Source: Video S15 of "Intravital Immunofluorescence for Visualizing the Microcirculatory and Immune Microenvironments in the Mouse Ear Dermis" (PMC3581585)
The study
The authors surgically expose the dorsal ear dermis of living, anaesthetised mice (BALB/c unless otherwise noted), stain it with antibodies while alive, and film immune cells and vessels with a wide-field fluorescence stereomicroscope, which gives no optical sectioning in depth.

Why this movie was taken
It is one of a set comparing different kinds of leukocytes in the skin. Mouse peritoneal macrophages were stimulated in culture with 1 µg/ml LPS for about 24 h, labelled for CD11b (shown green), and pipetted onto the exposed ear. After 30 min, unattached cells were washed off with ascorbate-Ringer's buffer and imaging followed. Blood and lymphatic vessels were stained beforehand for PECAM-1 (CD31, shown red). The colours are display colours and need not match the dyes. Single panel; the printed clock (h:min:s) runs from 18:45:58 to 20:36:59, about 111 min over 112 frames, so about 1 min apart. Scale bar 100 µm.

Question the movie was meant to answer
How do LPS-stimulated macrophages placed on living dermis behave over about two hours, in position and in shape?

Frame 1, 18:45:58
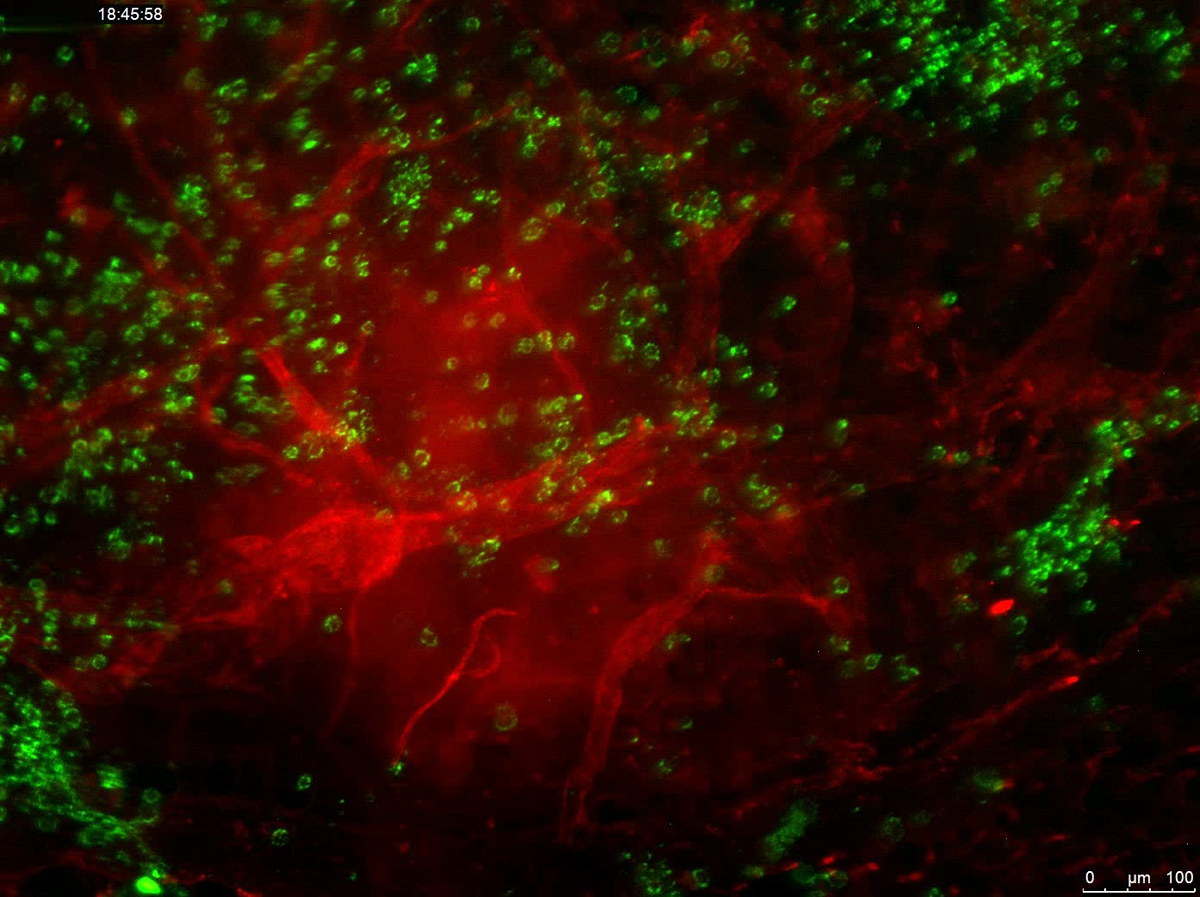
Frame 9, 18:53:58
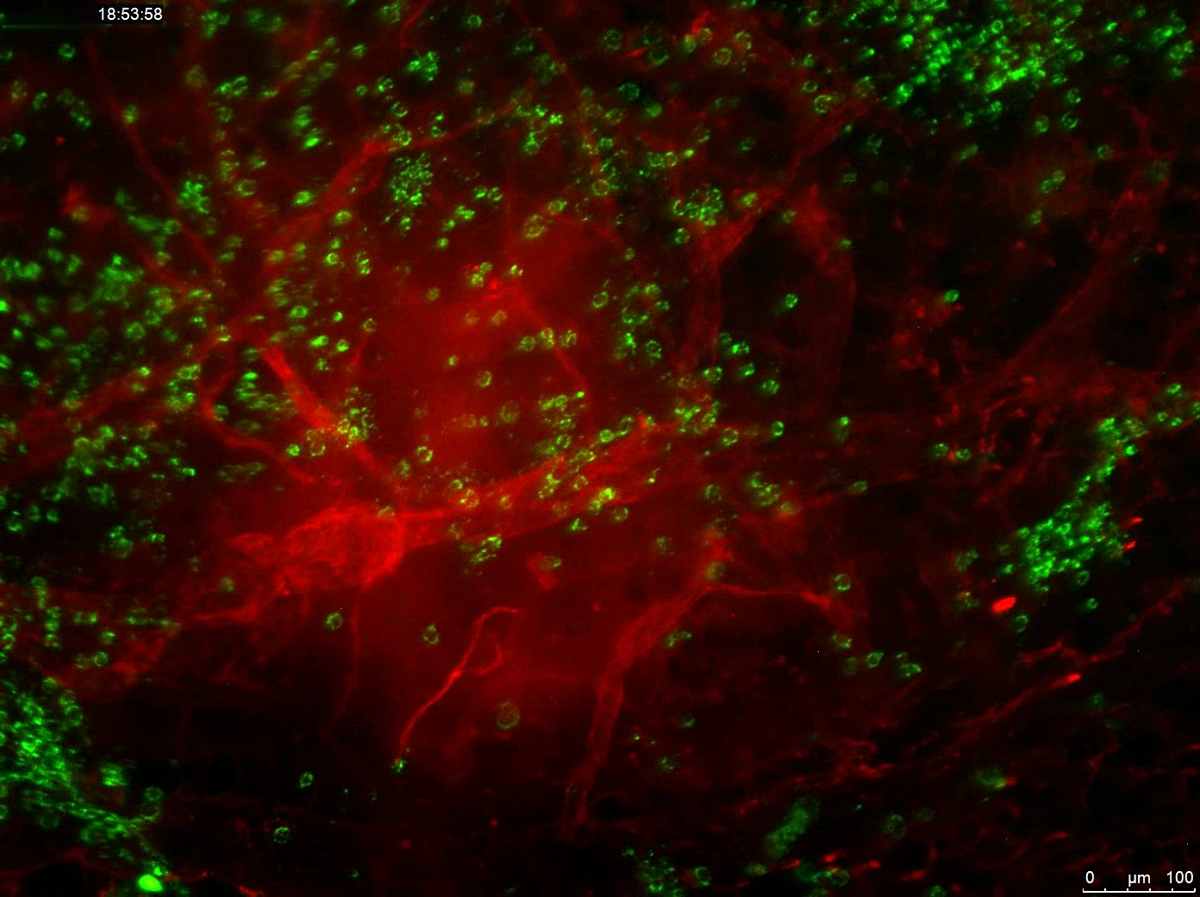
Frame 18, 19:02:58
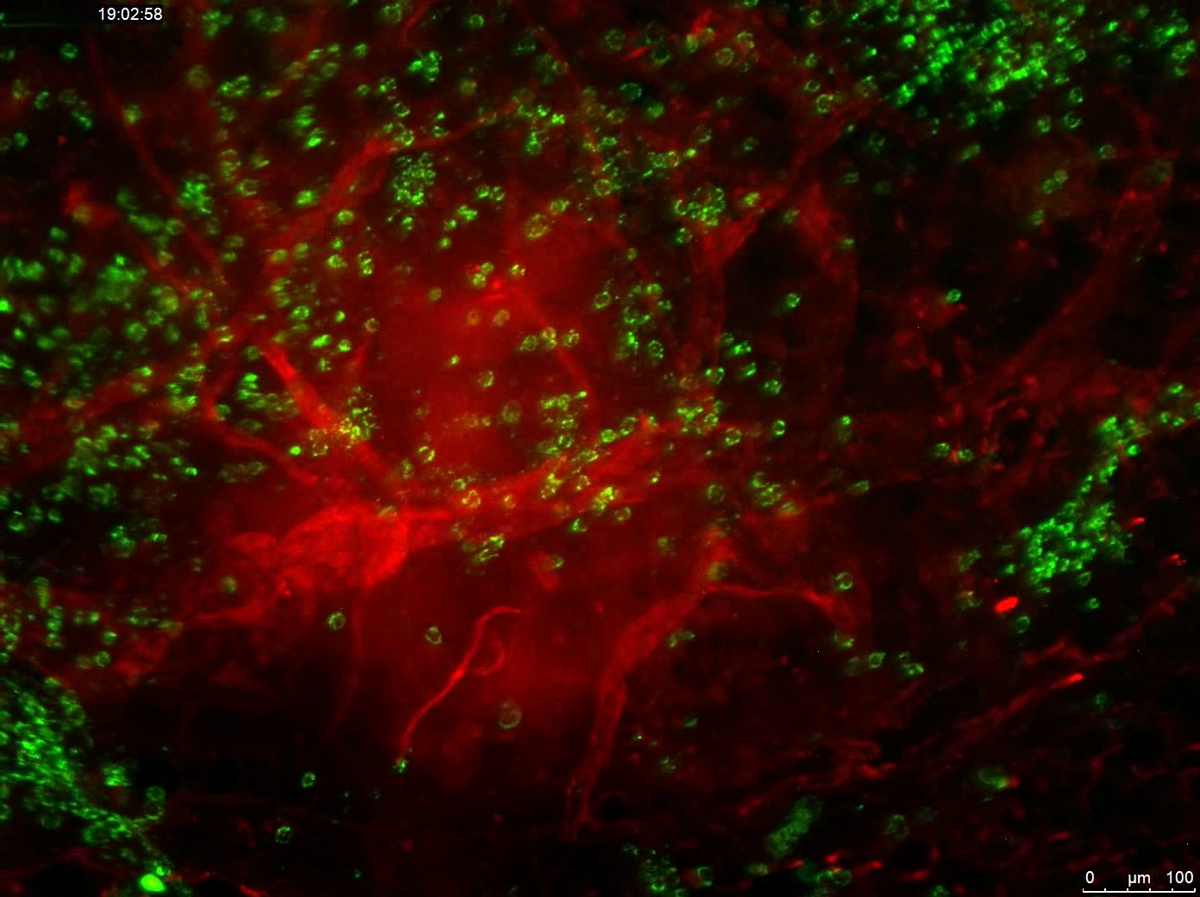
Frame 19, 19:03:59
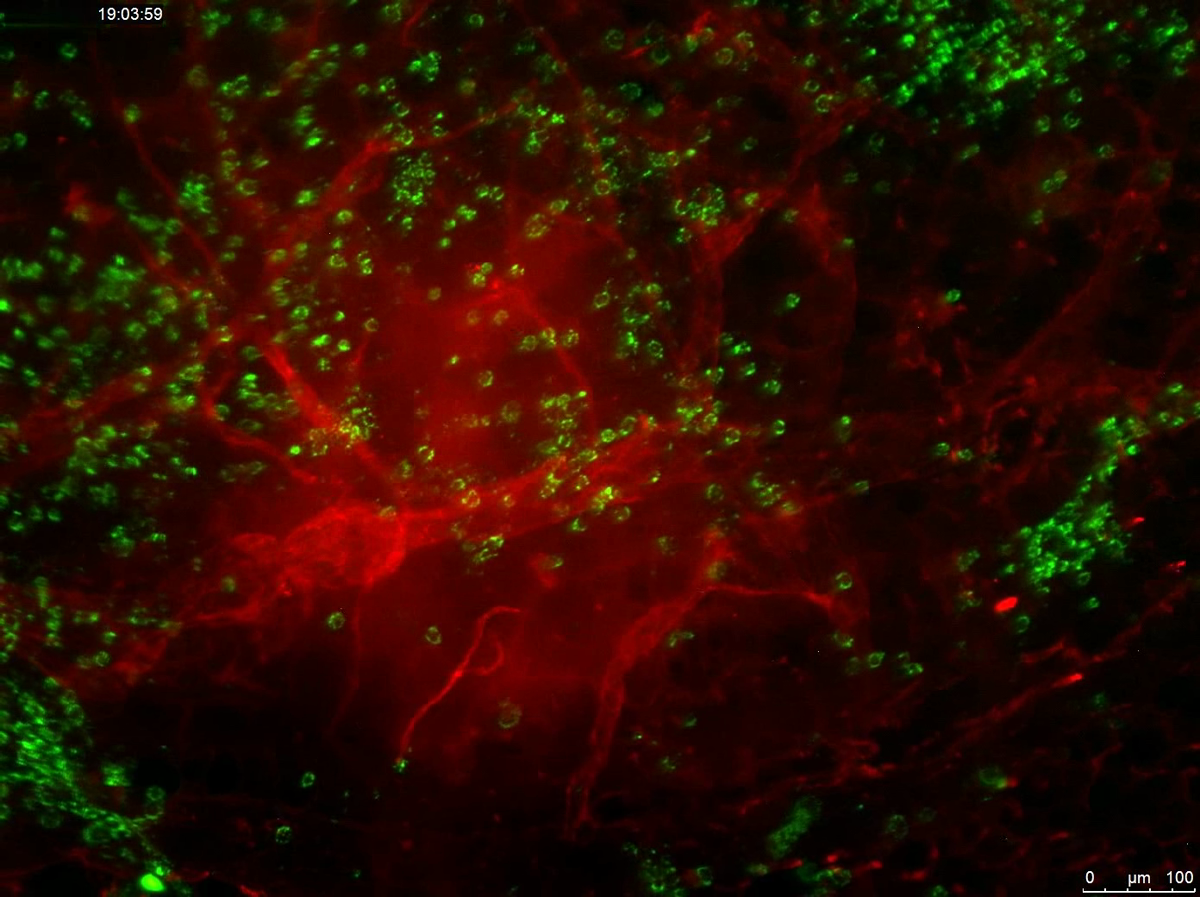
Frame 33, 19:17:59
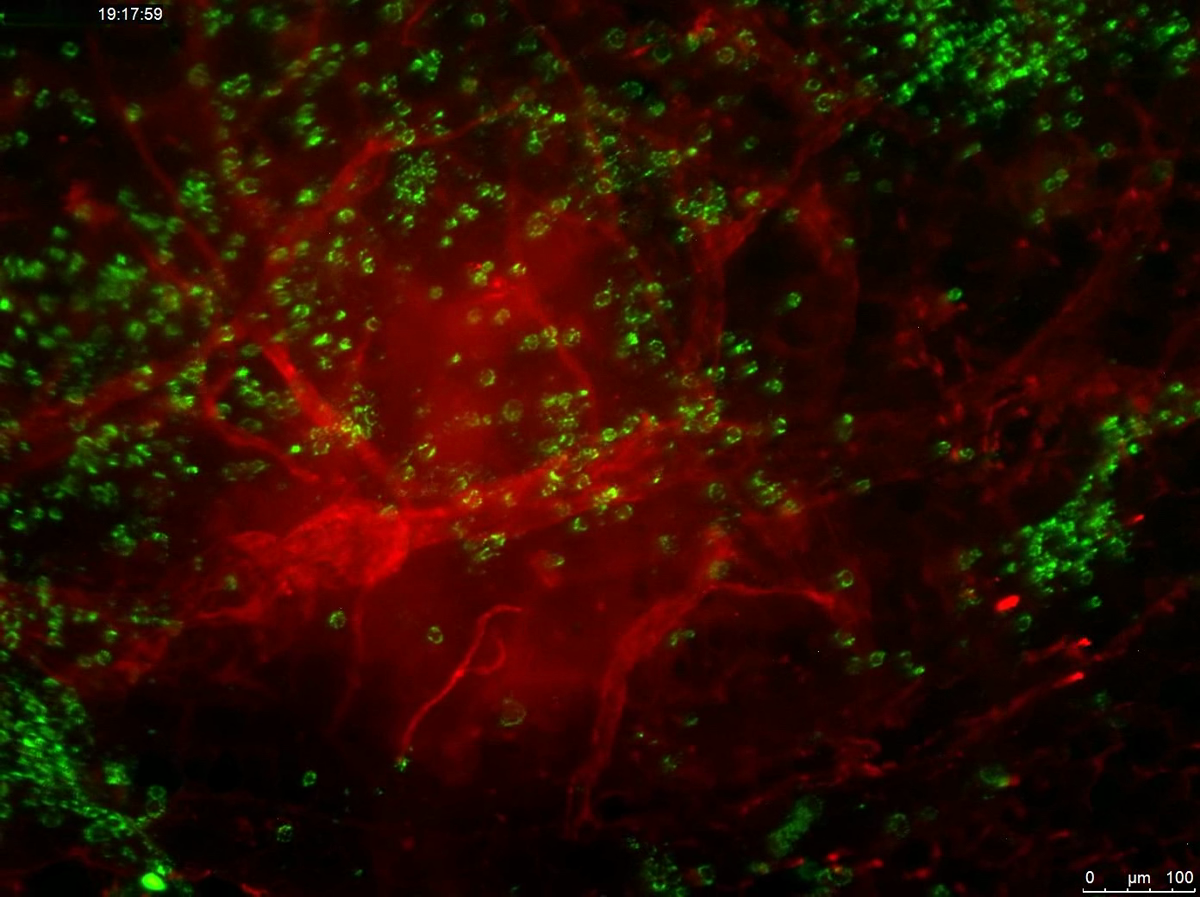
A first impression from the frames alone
One probable host leukocyte alternates runs, reversals, a return to the macrophage cluster and a final confinement. Seen: one PECAM-1-channel body leaves the cluster, circles back, runs about 180 µm away, arches past single macrophages and spends roughly the last half hour within about 25 µm. Macrophages and stationary bright bodies hold still, so drift is not the cause. Known: neutrophils and monocytes carry PECAM-1 and can crawl in this way. Inference: the cell switches between persistent and probing states without a steady cue, and a trap, local adhesion or photodamage holds it at the end. It is also an unplanned control, because the dermis permits crawling while the seeded macrophages stay put. It is a single cell, so the pattern is only suggestive.

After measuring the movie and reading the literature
One host cell roams, then gets held
Among hundreds of macrophages that stay put on living mouse skin, one bright cell of unknown type wanders for about 80 minutes, covers about 270 µm in one run, then slows about threefold and stays within about 22 µm for the last half hour.

The movie was made to show that LPS-treated macrophages stay where they land on living dermis, and nearly all do: of 379 green spots, 376 were found again at the end, with a median displacement of 1.3 µm; 13 moved more than 10 µm. Against them one bright body in the CD31 channel clearly crawls. It can be followed in 112 of 112 frames with no competing detection within about 100 µm, apart from an immobile neighbour it touches in the first three.

The first reader's path is broadly right, with corrections. The cell leaves the cluster edge, moves to and fro in a patch about 50 µm wide, skirts the cluster, then runs 267 µm, not 180. From frame 82 it stays within 21.5 by 21.7 µm at 3.7 µm/min, down from 8 to 14. Drift was removed, and immobile bodies step only 0.2 to 0.3 µm/min. A walk with fixed statistics never stayed so confined in three sets of 4,000 runs. The slow-down is real. Confinement beyond slowing is marginal (p = 0.026, window chosen afterwards).

'Alternates' is not supported: the regimes come essentially once each. The cell is not strictly alone either, since one small green speck also travels about 70 µm. Its elongated shape says nothing about polarity, because its axis is fixed and three immobile bodies share it.

Why it slows is untested. Steady brightness and persistent turns weigh against photodamage but do not exclude it. The hold lies 7 µm from a dark disc that was there beforehand. Only 2 to 3% of the area is as close to one of 92 such discs, but the disc was chosen after the fact, and in six earlier frames near similar discs the cell hardly slowed. A trap is possible, not shown. In unstimulated tissue one EGFP leukocyte in movie S10 also runs 106 µm and is then held for 143 min. The other three movies opened could not test it.

The passages read do not discuss the cell, though Figure 8c appears to show it, unmarked, at its final place. The nearest work opened describes T cells switching between straight and confined motion in lung; another shows slow, confined leukocytes at hair follicles in inflamed skin. What is left is one more example of familiar leukocyte behaviour, in a cell of unknown type. Its use is as an internal control: this tissue let a cell crawl while the seeded macrophages stayed still.

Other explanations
1. Cell-intrinsic change of mode without a cue (about 35%). For: intermittent motion is known in T cells; 1 S10 cell also runs then holds; earlier discs did not slow this cell. Against: each regime occurs essentially once, so switching is not shown.
2. Photodamage or decline (about 20%). For: the slow phase is last and light dose accumulates; speed is lowest in the final bins. Against: peak brightness does not fall (189 to 223) and turning stays persistent (mean cosine 0.62 before, 0.66 after). A light-dose test could not be run.
3. Movement in depth seen in projection (about 10%). For: no optical sectioning. Against: area and peak are steady in the hold.
4. Two cells joined in one track (under 5%).
5. Debris carried by fluid (under 5%): reversals among still macrophages argue against it.
6. Persistent random walk with fixed statistics: rejected over the whole track, but not strongly within the hold alone (p = 0.026).
7. Identity: neutrophil, monocyte, T cell, or a cell that took up labelled antibody; not distinguishable.

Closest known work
NEAREST: PMC5647329 (opened, passages): effector T cells in inflamed lung switch between confined and nearly straight motion within 2 h tracks. Same: long run and confinement in one track. Differs: lung, identified cells, 37 two-hour tracks, repeated switching. Left as new: only one more example, an unidentified cell in exposed ear dermis.
PMC3581585 (source; opened, passages and figures): body visible in Fig. 8c, not followed.
PMC11971313 (opened, passages): in contact dermatitis, transmigrating neutrophils are slower and more confined than others, and monocytes are slower at hair follicles (4.1 against 5.8 µm/min). Same: slow, confined movement in skin. Differs: inflamed, reporter-labelled, follicles identified; here no follicle is shown.
PMC4866325 (opening only): skin CD4 memory T cells cluster with antigen-presenting cells around hair follicles.
PMC10431918 (opening only): CD31 acts in extravasating neutrophils; compatible with a CD31-bearing leukocyte, does not identify this one.

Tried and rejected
Stage drift (smooth, about 10 px, removed). Duplicate frames and saturation. Joined tracks. Constant-statistics walk. Elongation as polarity: rejected as optical. Green label in the cell: 9.1 against 4.1 grey levels in the ring, too close to compression blocks to interpret. Specks as labelled macrophage pieces carried by unseen cells: one tracked, and the tracker sat on the macrophage edge until about frame 91, so no claim. Dark disc as trap: 2-3% by chance but post hoc, and no slowing in 6 earlier near-disc frames. Confinement beyond slowing: marginal, p = 0.026. Automatic tracking in S13 and S14 failed from crowding.

